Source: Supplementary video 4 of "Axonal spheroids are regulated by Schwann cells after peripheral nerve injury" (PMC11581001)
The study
The authors cut the posterior lateral line nerve of living, anaesthetised zebrafish larvae 3 days after fertilisation with a laser, film the nerve distal to the cut, and study axonal spheroids (bubble-like swellings on degenerating axons) and their surroundings.

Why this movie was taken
A membrane marker could not settle how spheroids are positioned relative to Schwann cells, so a cytoplasmic marker was used. Neurons express the calcium sensor HuC:GCaMP6s (cyan, brighter when calcium rises). Schwann cells express cytoplasmic mCherry fused to nitroreductase (sox10:Gal4;UAS:NTR-mCherry, yellow); no ablating drug is mentioned for this experiment. Three stacked panels: cyan alone, yellow alone, merge. Arrowheads, where shown, mark spheroids. Spinning disk confocal; by the methods, images are maximum projections of 1 µm slices unless otherwise stated. The printed clock (read as h:mm) runs from 00:08 to 04:58 over 59 frames, about 5 min apart. Scale bar 20 µm.

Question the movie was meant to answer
After the nerve is cut, where does the axonal signal lie relative to Schwann cell cytoplasm, and does this change over time?

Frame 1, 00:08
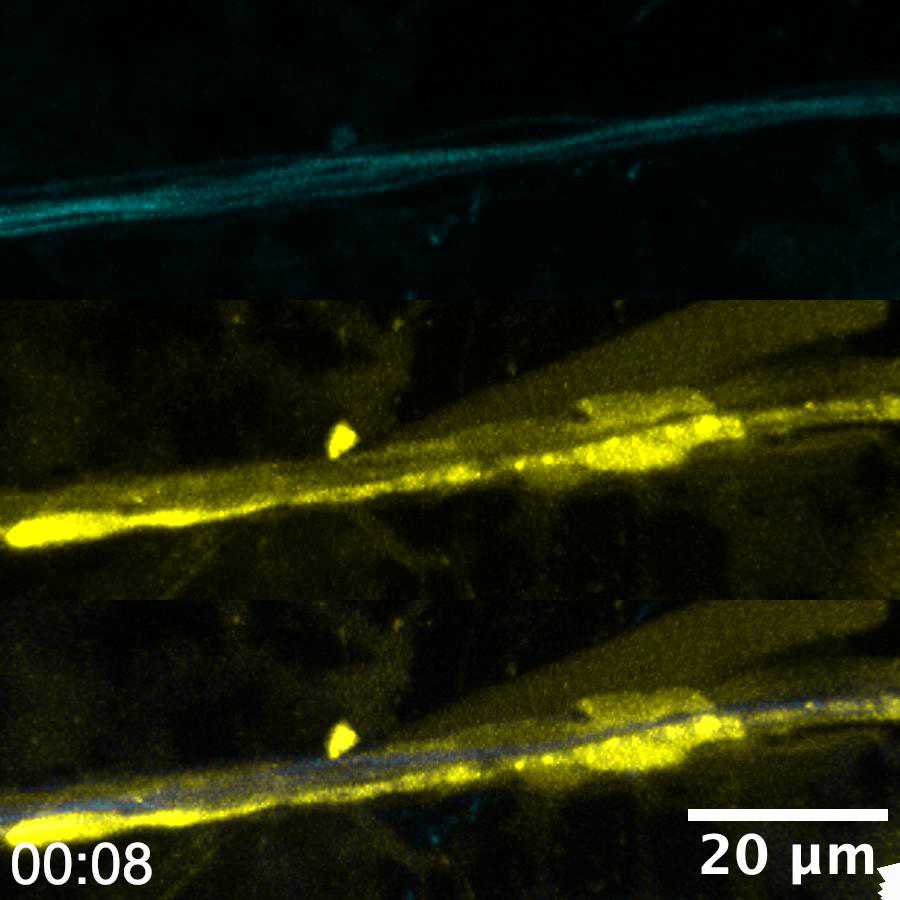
The posterior lateral line nerve carries axons of sensory neurons whose cell bodies sit in a ganglion behind the ear, and they relay water-movement signals from trunk hair cells to the hindbrain. Schwann cells line these axons; in other work they already express myelin genes at 3 days, but the sheath forms mainly between 4 and 7 days (PMC3780720). A laser cut separates the distal axons from their cell bodies. From other work, loss of the supplied survival factor NMNAT2 then lets SARM1 deplete NAD, and calcium entry and fragmentation follow after a lag, about three hours for fragmentation of these axons in one study (PMC3780720). Because this mCherry fills cytoplasm, a spheroid enclosed by a Schwann cell should appear as a GCaMP-filled gap in it, although a projection can also superimpose objects at different depths.

At 00:08 the distal axons still look intact: GCaMP6s is dim and continuous along smooth, parallel strands, with no spheroids, breaks or sustained high calcium. The Schwann cells are elongated too, their brightest cytoplasm running mainly along one flank of the bundle and thickening in two places, probably around cell bodies. Fainter mCherry overlaps the axons, perhaps from thin wrapping processes. A compact mCherry-bright body touching the nerve coincides with weak GCaMP-channel signal; it could be another sox10-lineage cell or debris, so it is not clearly axonal.

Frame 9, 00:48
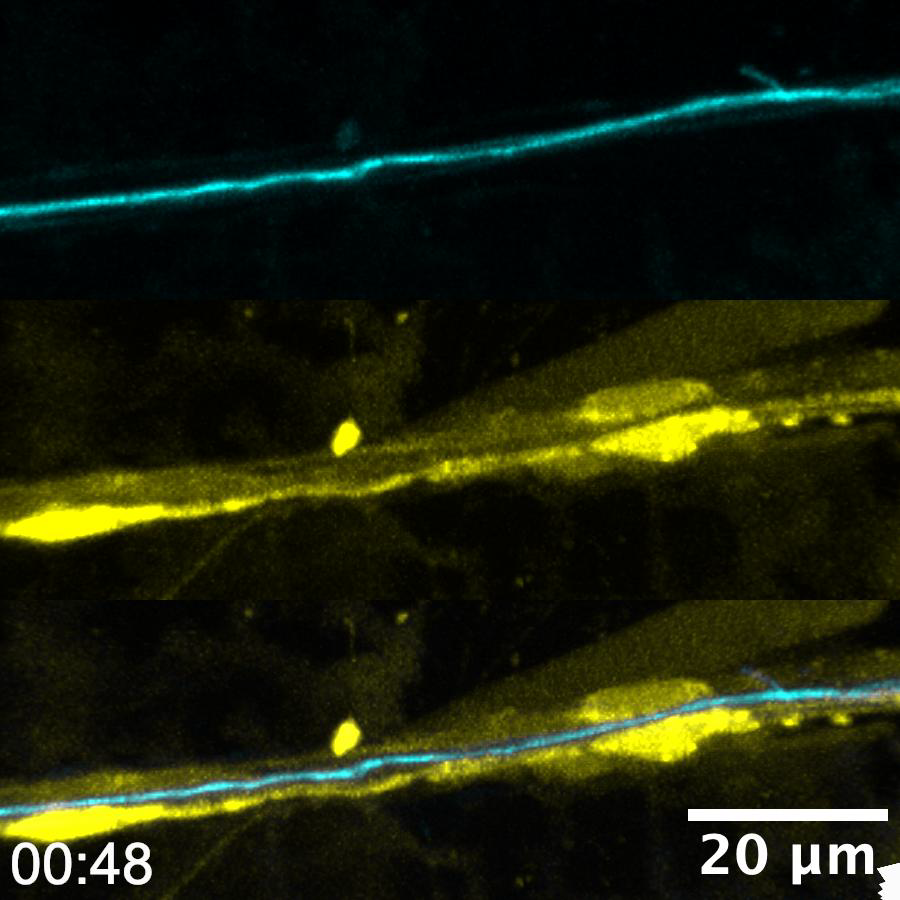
One axon, or a few tightly bundled axons, has now entered a high-calcium state while its neighbours have not. GCaMP6s stayed dim, even fading slightly, through 00:33. By 00:43 a single thin strand shines along its whole visible length, and it is still bright at 00:48. That is too fast over this distance for regrowth and too sustained for one action potential, though repetitive firing could mimic it. Probably calcium is entering a severed axon through a failing membrane or released from internal stores, with each axon reaching that point on its own schedule. A short side process near one end is now visible too, possibly a branch of this axon.

The bright strand remains continuous, slightly kinked but without spheroids, so calcium has risen here before visible fragmentation. It follows the mCherry-poor track between the two Schwann cell masses, already present at 00:08, so the axon still lies beside the brightest cytoplasm with no rounded gaps. The Schwann cells change only modestly, with a few mCherry beads along one edge.

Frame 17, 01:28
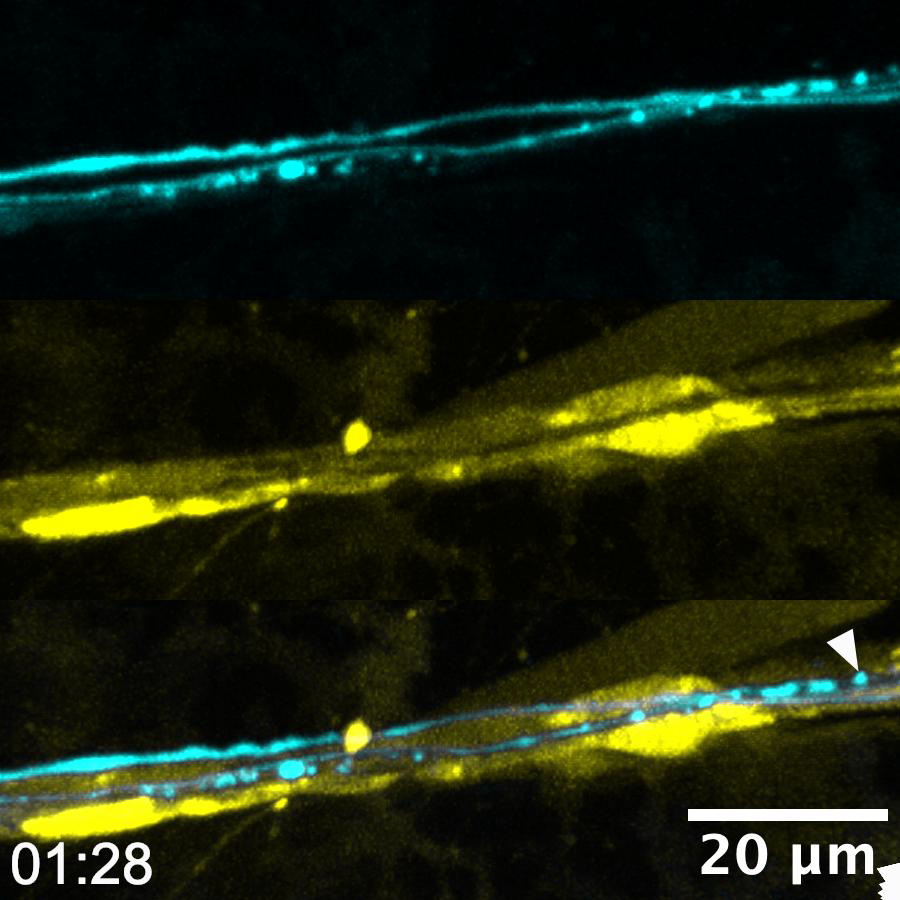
High calcium is now followed by axon breakdown, in successive waves. By 00:53 the bright strand has become a row of large GCaMP6s-filled spheroids joined by dim segments, within about five minutes of being smooth. By 00:58 most have gone and two remain; at 01:03 a continuous bright strand fills nearly the same path, running through a swelling still present at one of those sites. It is probably a neighbouring axon entering its high-calcium state, but the shared path and swelling mean recovery of the first cannot be excluded. This strand beads by 01:08–01:13 and is mostly fragments by 01:18, while that one site stays swollen to 01:28. Then two more strands shine, still continuous, supporting separate schedules for each axon. How the membrane bulges is not reported here: calcium-activated calpains may cut the cytoskeleton, while in cultured mouse axons spheroids need Rho and actin (PMC7508847). Fading spheroids may have ruptured, collapsed or lost calcium.

The spheroids, including the marked one, mostly lie beside or over dim mCherry, without clear rounded gaps, so enclosure is not evident. Schwann cells persist, but their bright flank becomes patchier, perhaps early remodelling.

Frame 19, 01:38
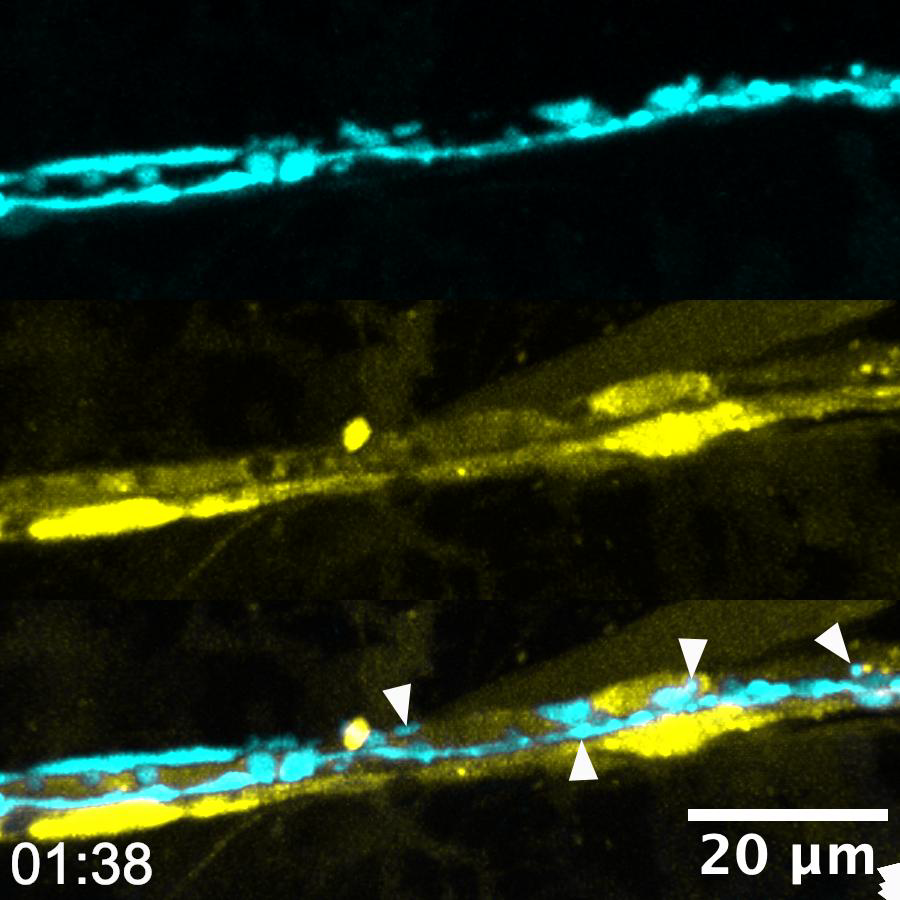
The calcium wave has now spread to most of the visible bundle, and swelling axons begin to displace Schwann cell cytoplasm. By 01:33 GCaMP6s is brighter and the strands thicker along much of the nerve, while one axon has broken beside the compact mCherry body. By 01:38 most of its thin segment between there and the Schwann cell masses is gone, leaving irregular clumps, whereas the neighbouring strand stays connected but lumpy. Membrane and axoplasm have probably gathered into these swellings as the cytoskeleton failed.

For the first time, small rounded gaps appear in the dim mCherry layer, and some match large GCaMP6s-filled spheroids. These spheroids may be pressing into Schwann cytoplasm or enclosed by it; the projection cannot distinguish the two. One Schwann cell's tapered end has also shortened, with a GCaMP clump now where it lay, suggesting retraction or displacement. Other spheroids still overlap or border mCherry without clear gaps, so the relationship is mixed.

A small mCherry bead that touched the flank at 01:28 is probably the one seen at 01:33 about 13 µm out along a thin process, and it is gone by 01:38, so labelled Schwann material may already be leaving the nerve.

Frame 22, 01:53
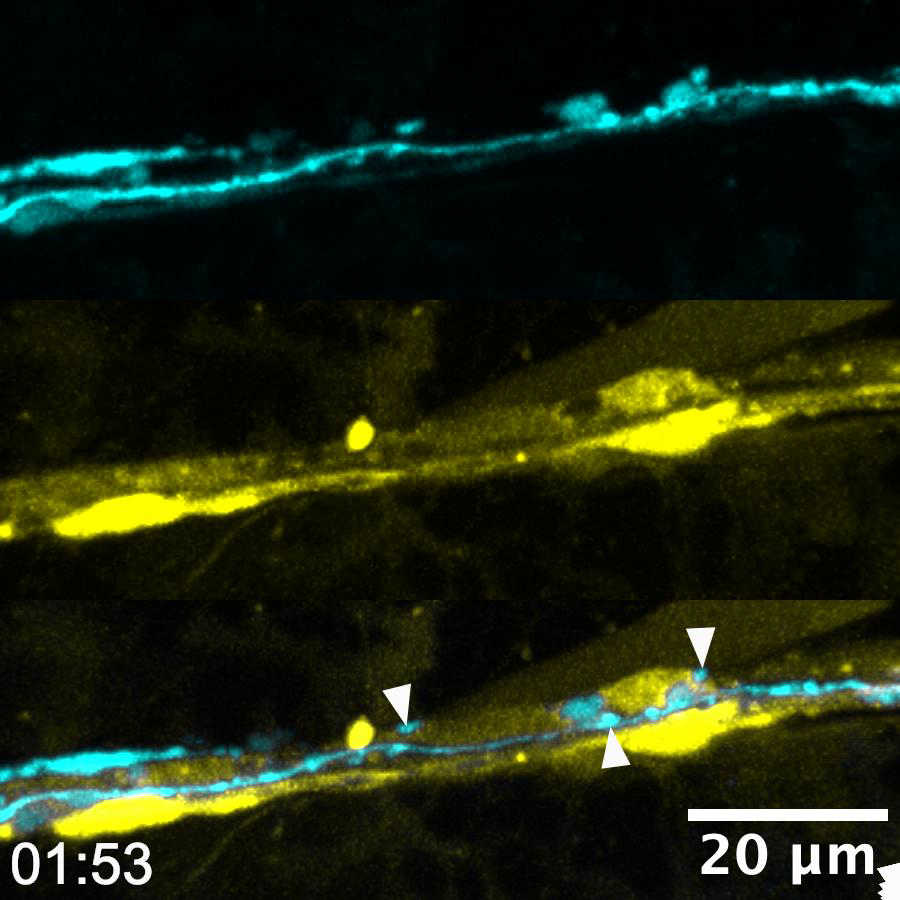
The axonal swellings are proving short-lived in some places and persistent in others, and Schwann cell cytoplasm changes shape alongside them. The large GCaMP6s-filled spheroids near the compact mCherry body fade between 01:43 and 01:48, and their rounded gaps in the dim mCherry layer largely fill in. This supports local, reversible displacement of cytoplasm, though not full enclosure. The spheroids probably collapsed, ruptured or lost calcium.

The neighbouring upper strand has broken back toward a thick remnant, while a thin, beaded strand remains continuous beside it. Some axons therefore still hold together, consistent with staggered breakdown.

Beside the paired Schwann cell masses, clustered spheroids persist. By 01:53 one sits in a dark notch at the tapered end of the upper Schwann cell, whose body has become slightly brighter rather than dying back. The far Schwann cell's bright end has also withdrawn slightly as a dim axonal swelling enlarges next to it. Pressure from the swelling or active Schwann remodelling could explain both.

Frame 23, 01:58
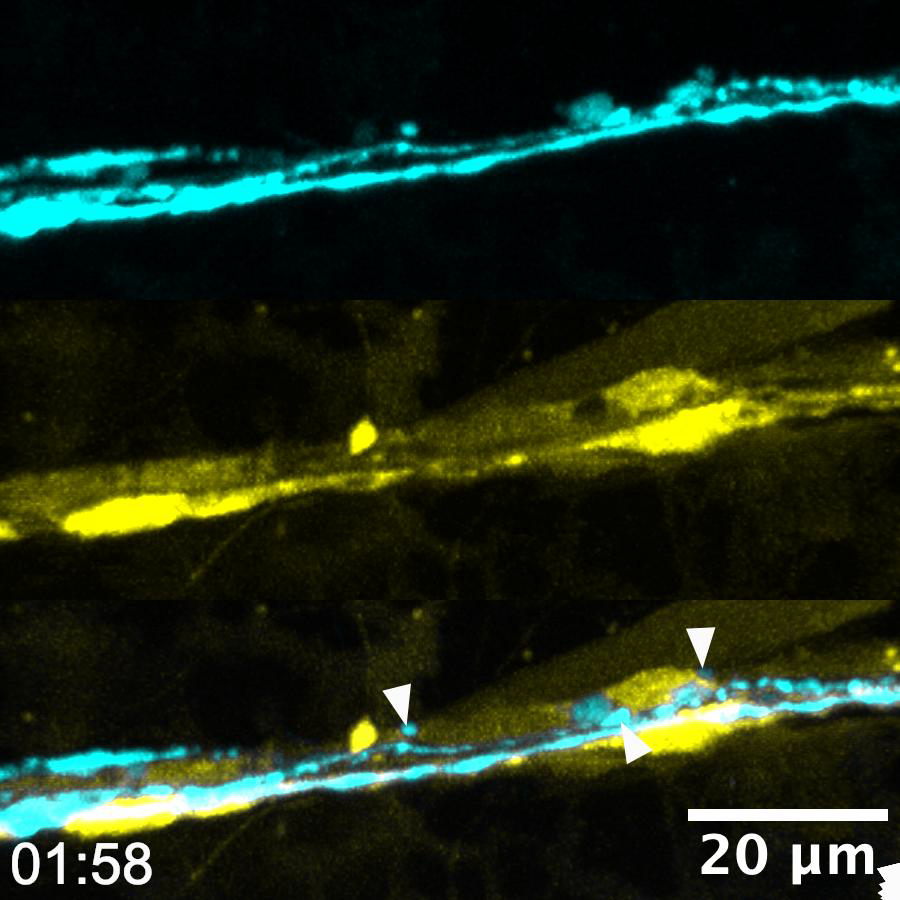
Another axon, or a small group, has entered the high-calcium state as the axon before it breaks up. The strand now blazing with GCaMP6s along the whole visible nerve follows one that was faintly visible at 01:53, so this is a calcium rise in an existing axon rather than growth. Its swelling beside the far Schwann cell was already present while dim, so local swelling here preceded the strong calcium signal. Some apparent thickening may be glare. The previously continuous thin strand is now rows of beads, probably as calcium-activated proteases dismantle its cytoskeleton.

The newly bright axon runs against the brightest Schwann cytoplasm and partly overlaps it, but leaves no row of holes there. By contrast, the notch in the upper Schwann cell's tapered end has become a clearer round gap matching a persistent spheroid, strengthening the case for indentation or enclosure.

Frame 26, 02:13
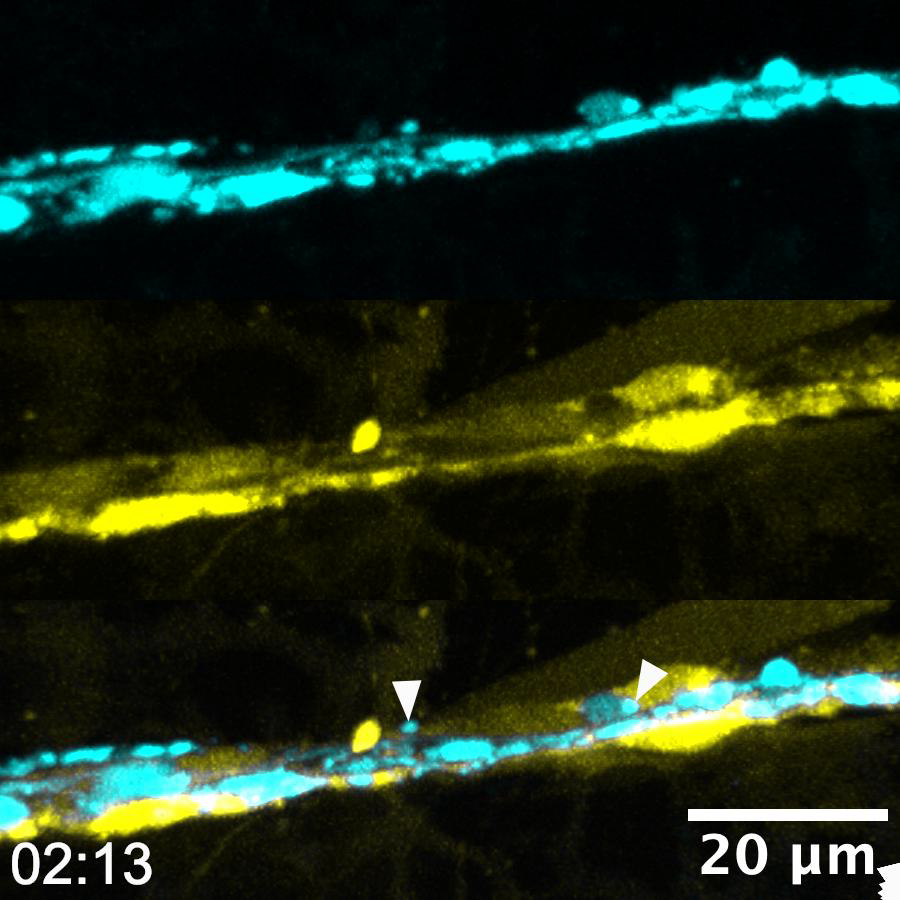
The axon that lit up last is now breaking up, and its contents are gathering into a few large swellings. Its strand was continuous at 01:58, had begun to thin and break between the two Schwann cell regions by 02:03, and by 02:13 is irregular, GCaMP6s-bright masses with beads between them. This takes about 15 minutes, slower than the first beading. Axoplasm probably drains from the thin segments as calpains cut the cytoskeleton. The largest mass, beside the far Schwann cell, has turned diffuse and granular, perhaps splitting into small fragments or leaking.

Schwann cytoplasm reshapes alongside: the far cell's bright body becomes scalloped, then flatter and longer, shifting a few micrometres along the nerve, and a darker patch in the dim layer partly matches the diffuse mass. The persistent spheroid still fills its gap at the upper Schwann cell's tapered end, whereas a new round spheroid past the paired cells bulges beyond the brightest cytoplasm. A small spheroid outside the bright flank appeared at 02:03 and was gone by 02:13. Positions therefore remain mixed.

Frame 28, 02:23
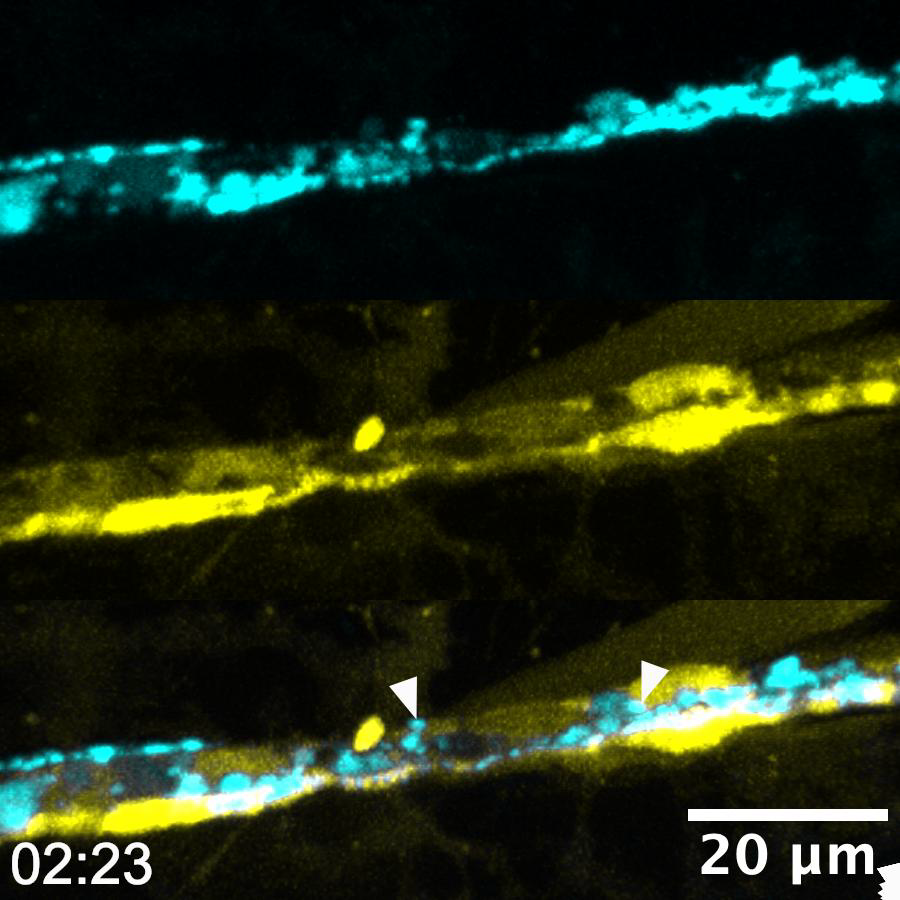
Across most of the nerve the axons are turning from thick, calcium-loaded masses into clusters of smaller spheroids, and Schwann cytoplasm now follows their outlines more closely. The smooth, tapered GCaMP6s mass beside the far Schwann cell holds its shape through 02:18, then by 02:23 is a pile of rounded spheroids, probably as its weakened membrane rounds up and divides. The diffuse mass next to it fades to a dim patch by 02:18, favouring leakage or calcium loss over splitting alone.

Past the compact mCherry body, a bright swelling fades between 02:18 and 02:23, leaving a faint outline over a dark gap in the dim mCherry layer. A swelling can therefore lose GCaMP6s signal yet still exclude Schwann cytoplasm, so fading need not mean collapse.

Nearby, the thin bright Schwann flank becomes finely serrated, roughly alternating with tiny axonal beads, and the upper paired cell's inner edge becomes notched beside spheroids. This strengthens the case for moulding around fragments, but enclosure remains unproven in projection.

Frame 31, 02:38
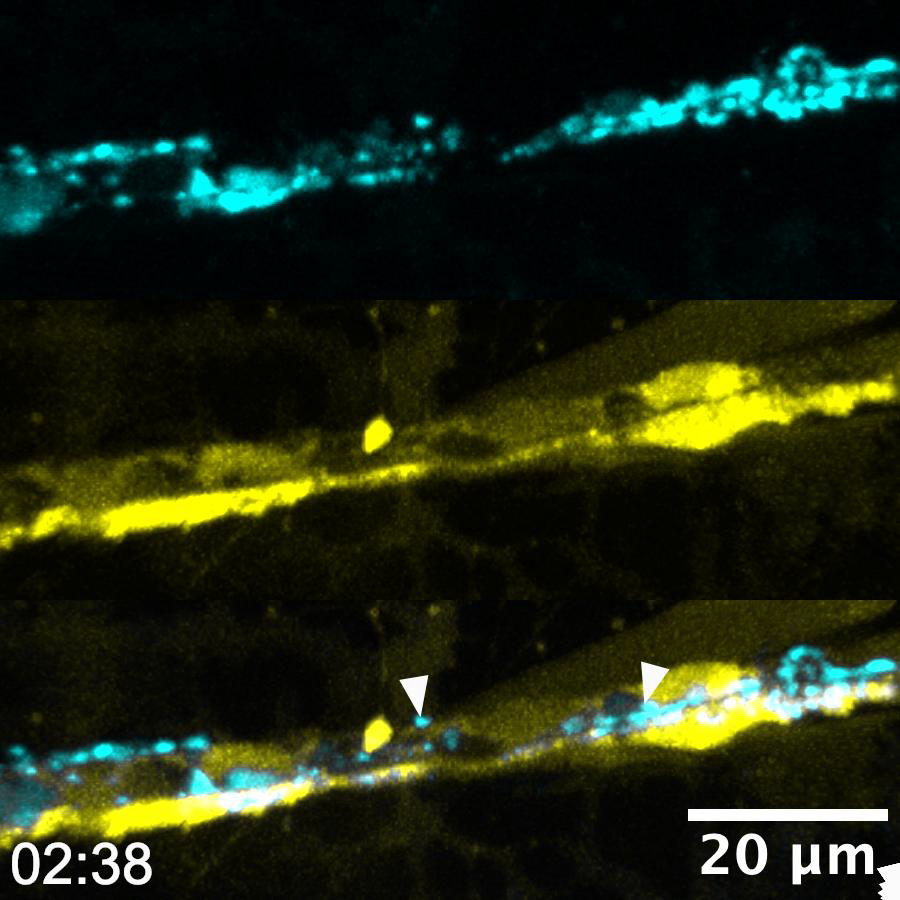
The axons are passing from swelling into fragmentation, and Schwann cytoplasm now outlines some remnants more sharply. The last thin GCaMP6s-positive link between the compact mCherry body and the paired Schwann cells parts by 02:28, and the gap widens slightly. Alongside the paired cells, thick masses resolve into small beads, probably as weakened membranes pinch off and reseal. By 02:38 some beads ring a dim centre just past these cells, perhaps around a swelling that has lost calcium or indicator.

At the upper paired cell's tapered end, the spheroid dims while its round mCherry gap gains a faint, more complete rim, favouring a cup or enclosure over a simple side notch. Another gap opens over the fading mass farthest along the nerve.

Beside the far Schwann cell, the rounded spheroids blend into one fading mass, so the earlier division may have been only surface bulging. That cell's bright cytoplasm lengthens toward the compact body, and the serrated flank smooths, making its moulding transient.

